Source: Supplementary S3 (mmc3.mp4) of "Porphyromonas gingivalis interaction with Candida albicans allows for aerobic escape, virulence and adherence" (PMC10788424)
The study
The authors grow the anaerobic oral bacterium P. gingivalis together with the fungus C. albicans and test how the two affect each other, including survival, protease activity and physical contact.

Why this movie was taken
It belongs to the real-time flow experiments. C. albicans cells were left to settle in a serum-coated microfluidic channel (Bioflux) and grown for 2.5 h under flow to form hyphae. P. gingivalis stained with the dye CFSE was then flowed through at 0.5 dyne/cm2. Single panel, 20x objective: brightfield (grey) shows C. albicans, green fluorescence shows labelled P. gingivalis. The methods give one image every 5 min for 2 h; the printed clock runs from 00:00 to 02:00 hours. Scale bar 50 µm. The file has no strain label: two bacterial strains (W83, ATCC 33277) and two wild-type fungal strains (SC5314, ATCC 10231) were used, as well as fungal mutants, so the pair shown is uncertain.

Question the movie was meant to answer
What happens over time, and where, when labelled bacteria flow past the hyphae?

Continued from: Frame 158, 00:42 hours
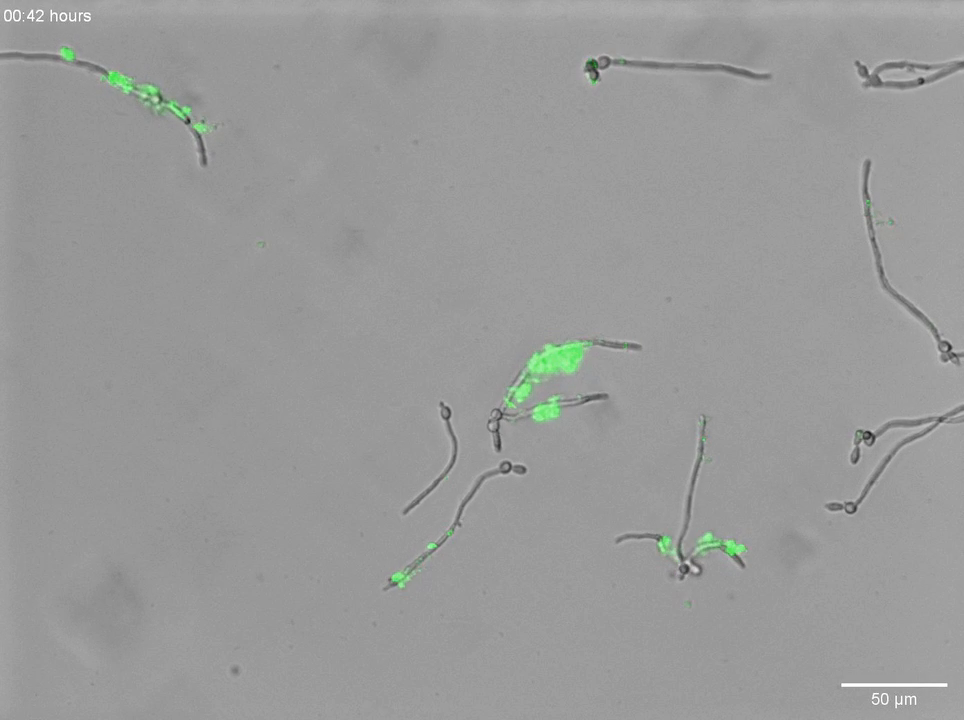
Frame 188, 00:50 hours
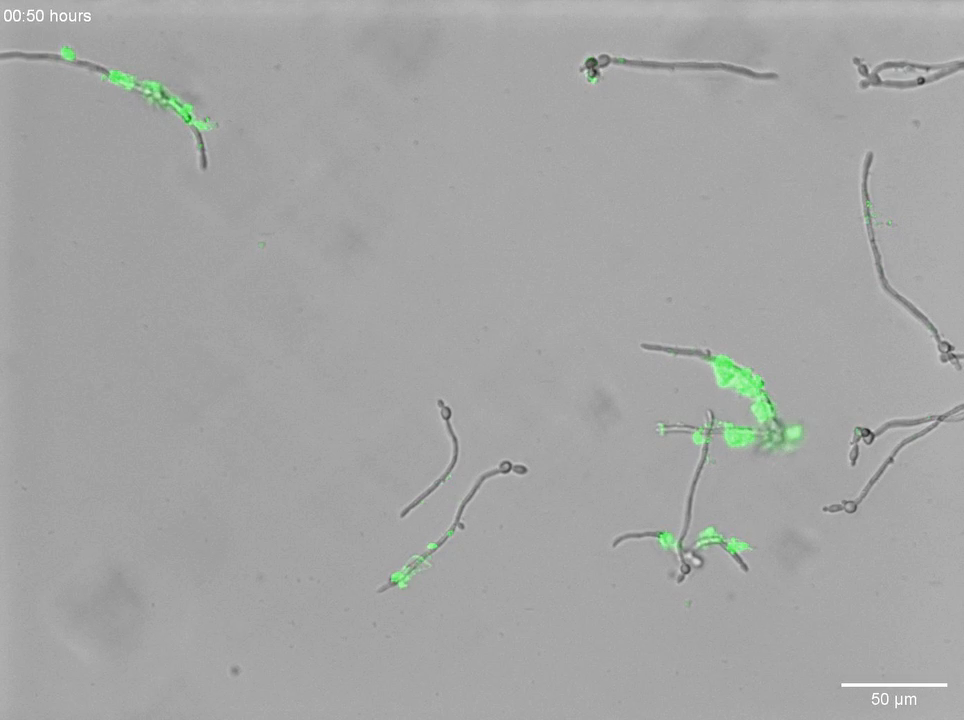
The first fungal cell loses its basal anchorage and flips over without losing its bacterial masses. Between 00:44 and 00:46 its mother cell lands about 135 µm away, while the longer hypha's tip stays almost exactly in place. The tip probably remained stuck to the surface as a hinge. The hyphae keep their order as a mirror image, so the cell most likely went up and over through the fluid instead of sliding round. The blurred mother cell suggests its base is still raised. Drag on the large CFSE-labelled sleeve probably drove the flip. No label remains at the old site, so these bacteria hold the hypha more firmly than the mother cell held the surface.

A new clump had joined the shorter hypha by 00:44 and travels with it. That hypha now crosses a long hypha beside the second cell, creating a possible trap. By 00:50 further clumps have appeared beside the displaced mother cell. Several hyphae elsewhere extend roughly 3 µm.

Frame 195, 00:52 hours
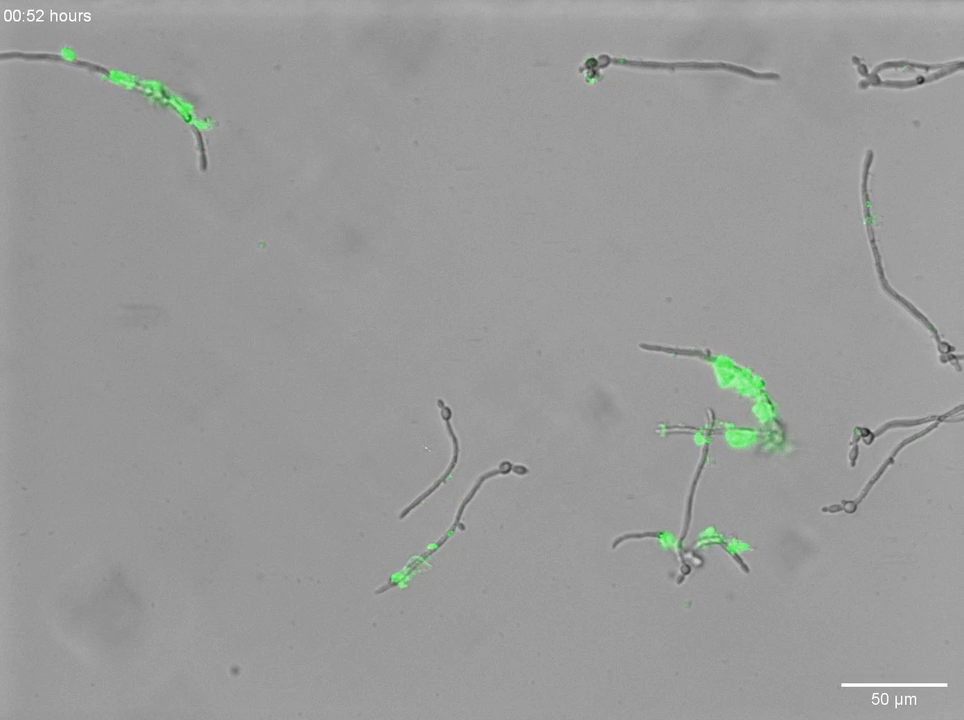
The bacteria lose a large clump for the first time since the flip: the roughly 9 µm CFSE-labelled mass on the far side of the first cell's displaced mother cell is gone, leaving only faint label. The blurred mother cell has barely moved, so detachment is more likely than the clump drifting out of focus. It had only recently appeared there, perhaps held by a few bonds on the raised base, where flow is faster. The sleeve and the shorter hypha's clumps have kept their size and place, so retention depends on how and where bacteria are bound. No comparable mass has appeared nearby, so the lost aggregate was probably carried away.

Beside a long hypha of another cell, the outermost CFSE speck, which stood about 9 µm off the wall, is no longer there, and the remaining label lies close against the shaft. Either a tethered speck was drawn in or it was washed off; one frame cannot tell. A few isolated specks elsewhere do persist on open surface. Hyphal growth is negligible over two minutes.

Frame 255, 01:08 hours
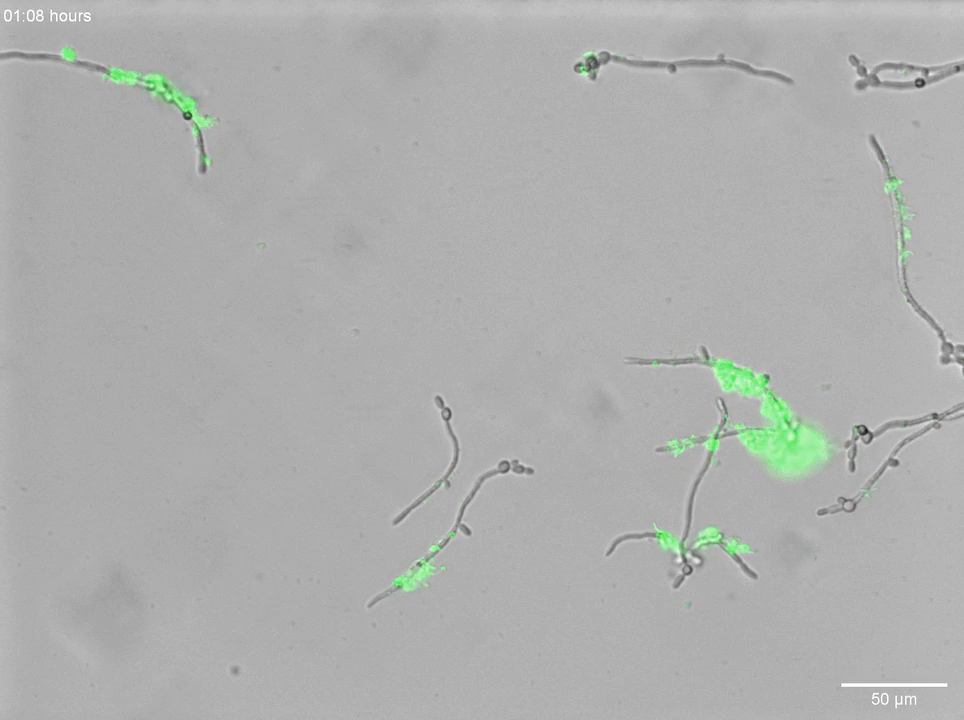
The first fungal cell's lifted base has become the field's main bacterial collector, so the site that lost a clump by 00:52 can still capture more. CFSE returns there by 00:56 and then rises steadily to a mass about 40 µm across, merging with the shorter hypha's basal clump. This steady gain suggests continual supply from the flow, with bacteria sticking to bacteria well beyond the fungal wall. The mass is out of focus, so it is probably raised in the stream, and blur exaggerates its size.

A thin CFSE strand reaches from near the first cell's sleeve to the tip of the crossing hypha at 00:56-00:58 and is gone by 01:00, so bacteria can briefly span two fungal cells but this link did not hold.

After 01:04 the drag seems to shift this cell's hyphae: the supposed tip hinge moves about 6 µm and blurs, so that anchor may be slipping. The sparsely speckled long hypha also gathers a row of tufts and bends sideways about 11 µm, without losing them.

Fungal growth continues. Tips, including a loaded one, advance roughly 4-8 µm, buds multiply, and new side outgrowths emerge. On the first cell's shorter hypha, bare tip now extends past the outer deposit, as expected when only the apex elongates.

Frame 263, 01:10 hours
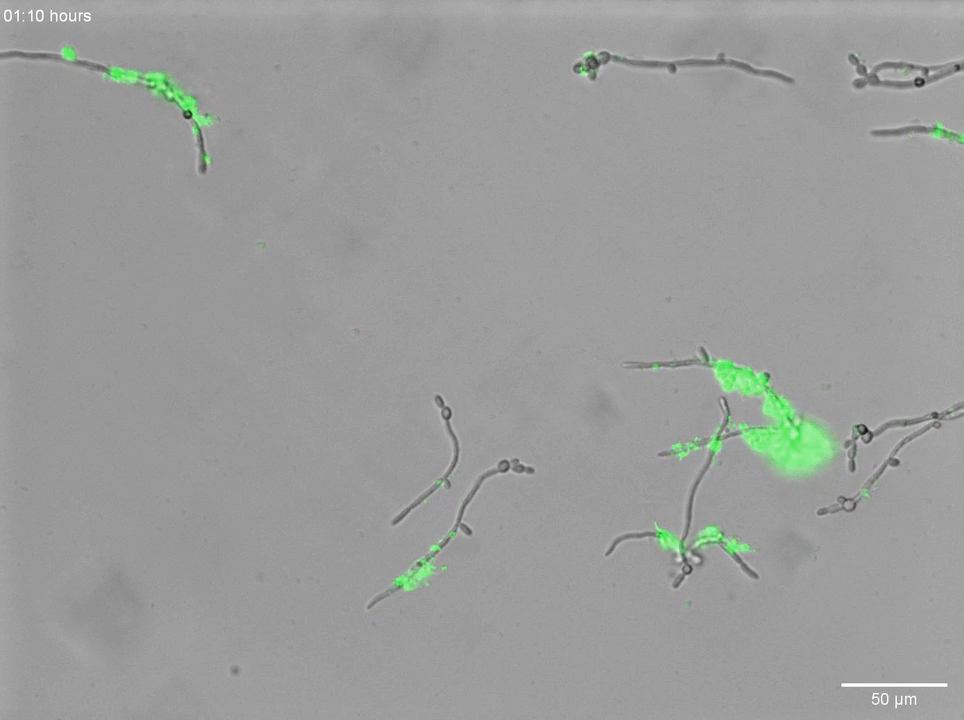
The cell with the long tufted hypha has lost its basal anchorage, as the first cell did. Its mother cell and buds, about 105 µm from the tip, have left the field within one interval. The hyphal tip is within 2-3 µm of its old position, but the shaft now swings round from it and runs out of view. The outer CFSE-labelled tuft is still attached and no label marks the old track, so bacterial bonds again outlasted the mother cell's grip. The remaining tufts are out of view.

In both flips the base ended up on the same side of its tip, probably downstream. The sideways bend seen by 01:08 was likely early strain. Bacterial drag may have helped, but this load was modest, so hyphal length and weak basal adhesion probably mattered too. The stretch between tip and tuft looks about 6 µm longer, too fast for growth, so this part was probably tilted before.

The first cell's hyphae creep only about 2 µm and keep their masses. Deposits elsewhere are steady.

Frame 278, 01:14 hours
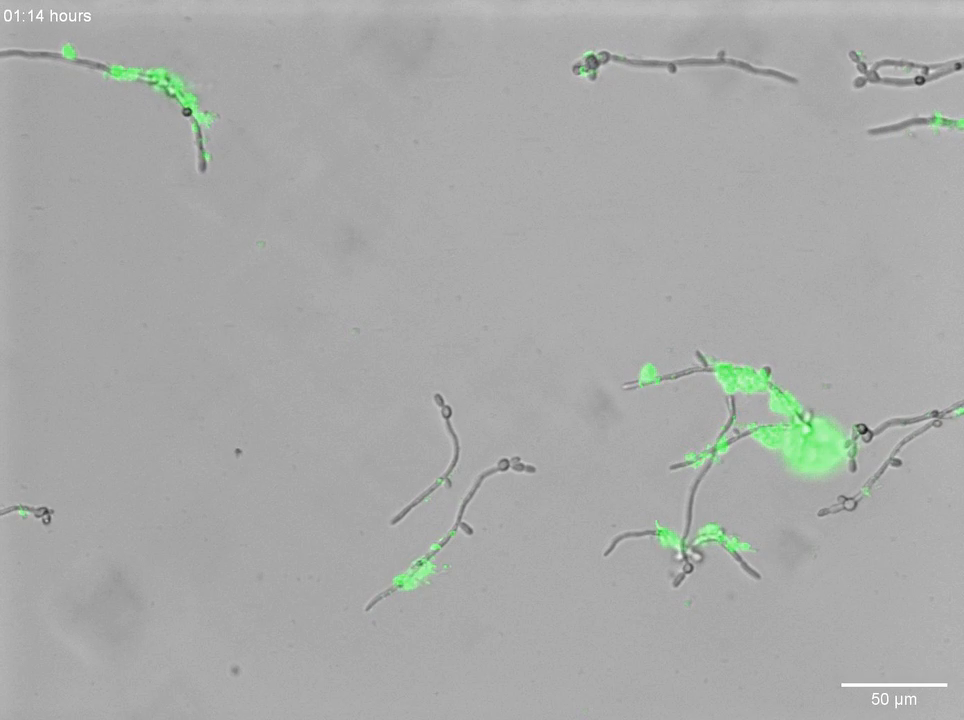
The first fungal cell is still being dragged downstream, and its hypha's old anchor is giving way. The outer end of its longer hypha swings about 10 µm sideways, while its bacteria-laden base shifts about 7 µm until its blurred mass seems to meet a neighbour's bud chain, although they may lie at different heights. The crossing hypha bends about 4 µm along with the shorter one, so the contact now transmits force. The main deposits travel intact.

By 01:12 the longer hypha also catches a CFSE-labelled clump about 9 µm across, some 10 µm from its tip, where there had been only specks. It first stands off the wall, then sits flatter against it by 01:14, probably as more bonds form. The swing had already begun by then, and added drag may have increased it.

Another mother cell enters the upstream edge by 01:12 and stays, with its lightly labelled hypha trailing upstream. This fits a third base-over flip, though a drifting cell that lodged there would look the same.

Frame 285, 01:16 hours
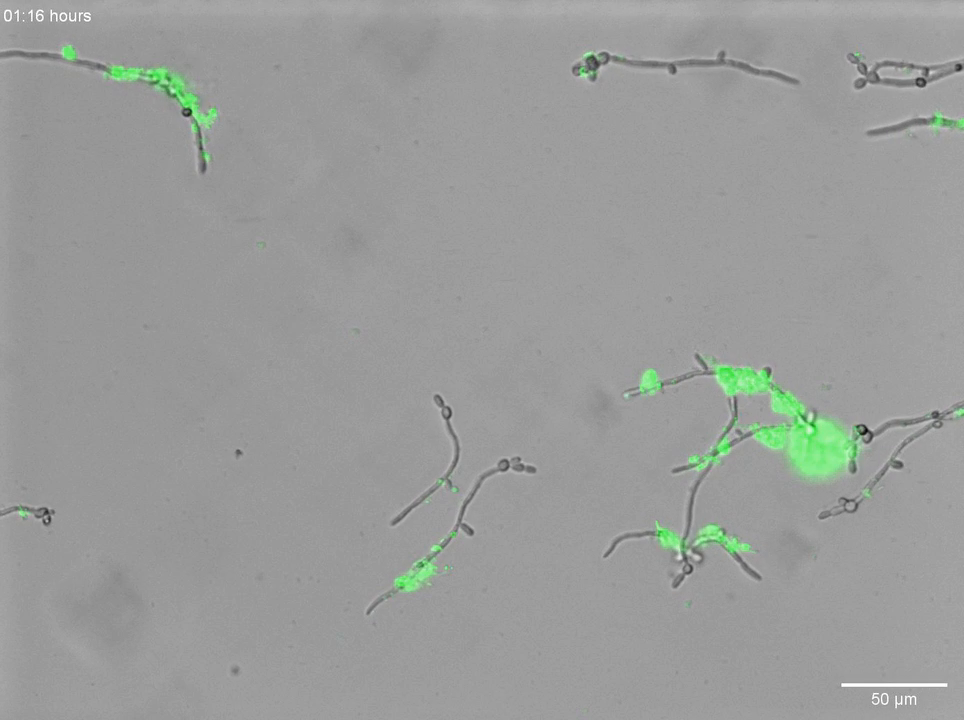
The first fungal cell keeps creeping downstream, but more slowly. Its raised, CFSE-labelled basal mass advances about 2 µm, and the longer hypha's outer end swings only about another 3 µm. The anchor is probably still yielding, with the crossing hypha and remaining surface contacts sharing the load. The neighbour's bud chain has not moved although the mass now overlaps it further, so this contact is not visibly pushing the chain. The two may lie at different heights, or the chain may be firmly held.

Bacterial bonds hold throughout: the clump near the longer hypha's tip travels with it. A small CFSE spot now marks that tip, which long stayed bare, again suggesting that apical wall can bind bacteria. One frame cannot show whether it will last.

On another cell, a new CFSE speck sits beside a short side outgrowth of the hypha, extending capture to a young branch. Other deposits are largely steady, and hyphal growth is too small to separate from movement.

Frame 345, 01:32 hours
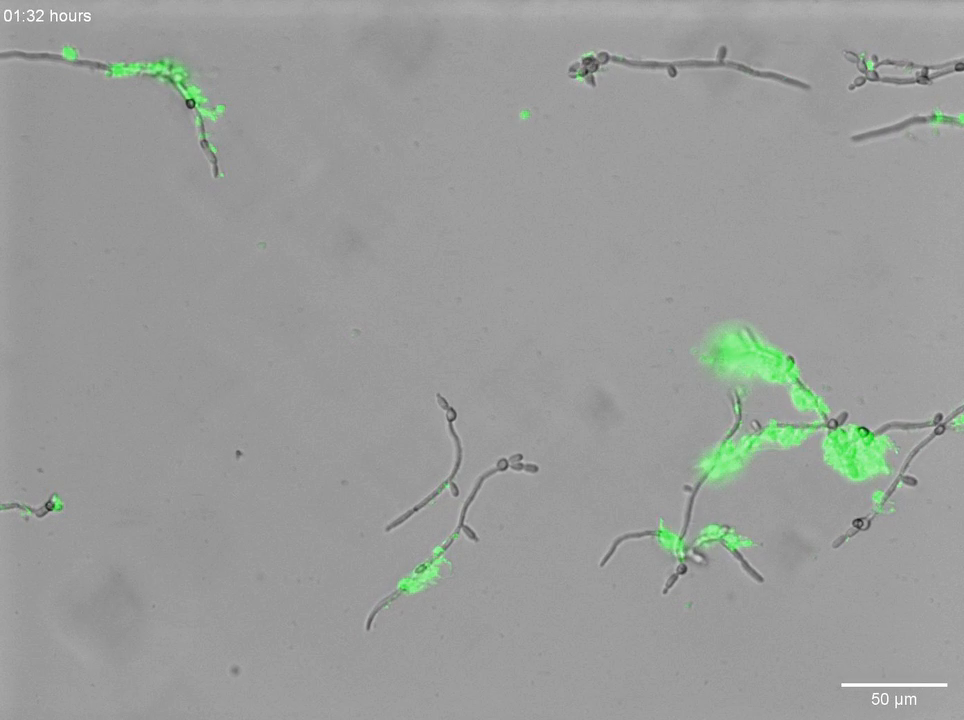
The first fungal cell finally loses its tip anchor, and its two ends swap roles. By 01:24-01:26 the longer hypha's tip blurs and the clump near it enlarges, suggesting that added drag helped peel the tip up. By 01:28 the outer shaft has left its place and merged into a blurred, CFSE-labelled mass, probably folded up into the flow. Meanwhile the mother cell advances about 11 µm and its bacterial mass sharpens, so it has settled toward the surface. It now lies in focus against the neighbour's bud chain, which makes real contact likelier and may be what stops the cell. The shorter hypha's outer part also lifts, and its deposit grows. Bacteria hold throughout, although loss of some near the tip cannot be excluded.

A second neighbouring cell, whose hypha crosses the first neighbour's, slides about 11 µm, mostly by 01:24, well clear of the basal mass. That mass therefore did not push it; drag on its own hypha, which runs downstream out of view, is likelier. The bud-chain neighbour barely moves.

A CFSE clump hovering beside the upstream mother cell from 01:18 is against it by 01:28, probably first tethered. Another, about 4 µm across, sticks to open surface from 01:28 to 01:32, so substrate capture is rare but real.

Several hyphae extend about 4-7 µm, and side branches lengthen.

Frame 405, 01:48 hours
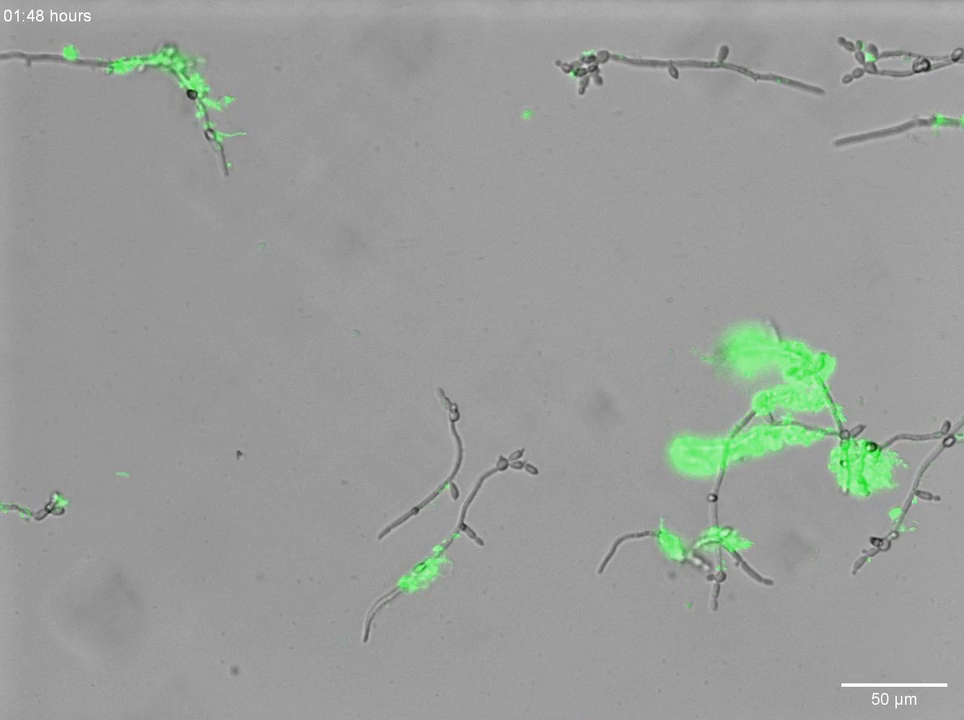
The bacteria now bridge separate fungal cells, and the drag spreads through the network. From 01:36 a blurred CFSE-labelled patch grows between the first cell's longer hypha and the crossing hypha's tip. By 01:48 it is a sharper band joining them. The shorter hypha's outer mass enlarges abruptly between 01:40 and 01:42, probably by catching an aggregate. A new lobe joins the longer hypha's mass by 01:44.

Two minutes after that gain the group slips: between 01:42 and 01:44 the bud-chain neighbour jumps about 4 µm and the second neighbour about 8 µm. By 01:48 they have moved about 8 and 13 µm since 01:32, and the first cell's base about 8 µm. The base and bud chain move together, so their contact is probably real and the neighbour only slows the cell. The second neighbour, with no visible contact, moves farthest, so pulling along the neighbours' own crossed hyphae may matter as much as pushing by the mass.

Between 01:46 and 01:48 the crossing hypha's mother cell slips about 18 µm, while the second cell's deposits beside it stay put. The bridge or the shorter hypha's mass probably pulled it loose.

Elsewhere, a CFSE streamer trails from a loaded hypha by 01:44, perhaps stretched by flow. A small labelled streak also persists on open surface. Hyphae, including a loaded one, extend about 5-8 µm, and buds multiply.

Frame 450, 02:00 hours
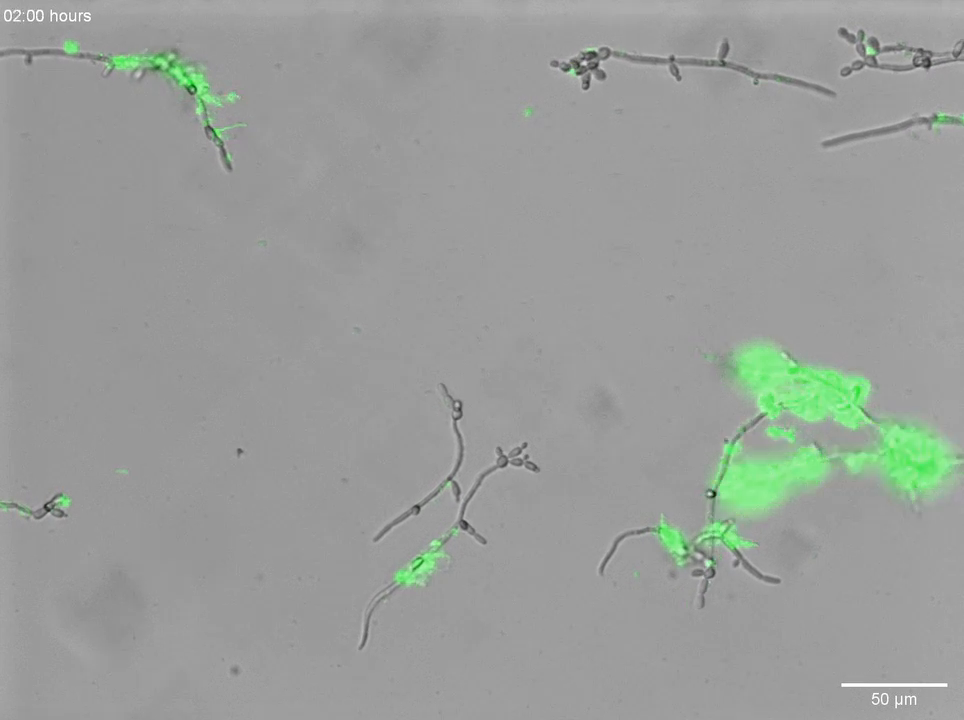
The anchors holding the first fungal cell now fail. The bud-chain neighbour slides steadily, about 11 µm by 01:56 and another 3-4 µm by 01:58. The second neighbour, whose hypha catches a new CFSE-labelled clump by 01:54 that enlarges by 01:56, slides farther, about 15 and then 5 µm. By 02:00 the second neighbour has left view, probably flipped downstream or detached. The bud chain is no longer distinct; dark bodies inside the basal mass and a faint hypha leading out of it suggest that it was carried along with the bacteria. No label remains on the old tracks. Bacterial drag probably helped break these anchorages, but the pull on hyphae beyond the field is unseen.

With these supports gone, the first cell's basal mass surges about 16 µm in the last two minutes. That mass and the shorter hypha's blur, so they have probably lifted into the stream. The bridge to the crossing hypha holds and merges with the mass above, while that hypha's mother cell shifts only about 4 µm and now probably carries much of the load. Its shaft bears new label, perhaps bacteria left as the shorter hypha's mass slid past, and a CFSE fragment about 11 µm long lies apart below the bridge, probably torn from that mass.

Deposits elsewhere persist, and hyphae, loaded or not, extend about 4-6 µm. After two hours, bacteria remain overwhelmingly on fungus, with only rare small deposits on open surface.

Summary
*C. albicans* hyphae extend at their tips while their walls catch *P. gingivalis* carried past by flow. The field is free of label at 00:00. CFSE-bright aggregates lodge in a hyphal fork at 00:02, spread along that shaft by 00:10, and reach several other cells by 00:30. Labelled area rises from about 220 µm² at 00:10 to 800 at 00:30, 1,900 at 01:00 and 5,600 at 02:00 (late values enlarged by blur). Bacteria probably bind bacteria already held, because masses grow well beyond the narrow wall. One clump is lost at 00:52, but most persist.

Fungal anchorage often yields first, usually at the base while hyphal tips hold. Bases slip or lift at 00:14-00:20 and 00:36-00:42, the most loaded cell flips at 00:44-00:46, and a lightly loaded one flips at 01:08-01:10. The first cell's raised base gathers a mass about 40 µm across by 01:08 (enlarged by blur), and its tip anchor releases by about 01:28. By 01:48 bacteria bridge two fungal cells. Two neighbours slide from 01:42; by 02:00 one has left the field, the other seems carried along with the basal mass, and the first cell surges. Hyphae grow throughout, and buds multiply.

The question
The movie answers the question clearly in outline: flowing bacteria accumulate on the fungus, mainly on hyphae, and largely stay under 0.5 dyne/cm². The 00:02-00:12 frames show capture and growth at occupied sites; 00:46, 01:10 and 02:00 show retention through displacement. Mother cells and buds also hold label from 00:30, while open surface has only rare small deposits. The study's other flow movie shows the same hypha-centred pattern.

It answers only partly how and how generally. Capture is very uneven: one long hypha stays almost bare for two hours. In other work hyphal binding depends largely on bacterial InlJ and fungal Als3 (PMC5915736), but here adhesion, trapping and bacterial self-aggregation cannot be separated, the strains are unidentified, and neither movie is labelled as an adhesin mutant or inert-fibre control.

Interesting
1. Loaded fungal cells slip or flip while keeping their bacteria, and the base lets go before the tips (00:20, 00:42, 00:46, 01:10). This fits other work in which germ-tube tips appear to be the main anchor (PMC7595616). Bacterial drag could promote fungal detachment and spread; the movements are clear, the cause only moderately likely because a lightly loaded cell also flipped and a neighbour slid from 01:16 without touching the large mass. Compare detachment with and without bacteria at several shear rates, tracking load per cell.

2. Tip growth leaves deposits behind: on one hypha, the bare stretch beyond the main deposit lengthens from about 8 µm (00:42) to 35 µm (02:00). A loaded and a nearly bare hypha both gain roughly 45 µm, so binding did not visibly slow growth there. New wall may be less adhesive, but bacterial supply may also have fallen, and other tips caught clumps. Pulse bacteria at set times while staining Als3 and new wall.

3. Mother cells form bud clusters while their hyphae extend, including nearly bare cells (02:00). Mixed growth is clear, its cause unknown; flow medium or dissolved bacterial products are guesses. Compare plain medium, bacterial supernatant and live bacteria, using hyphal and yeast reporters.

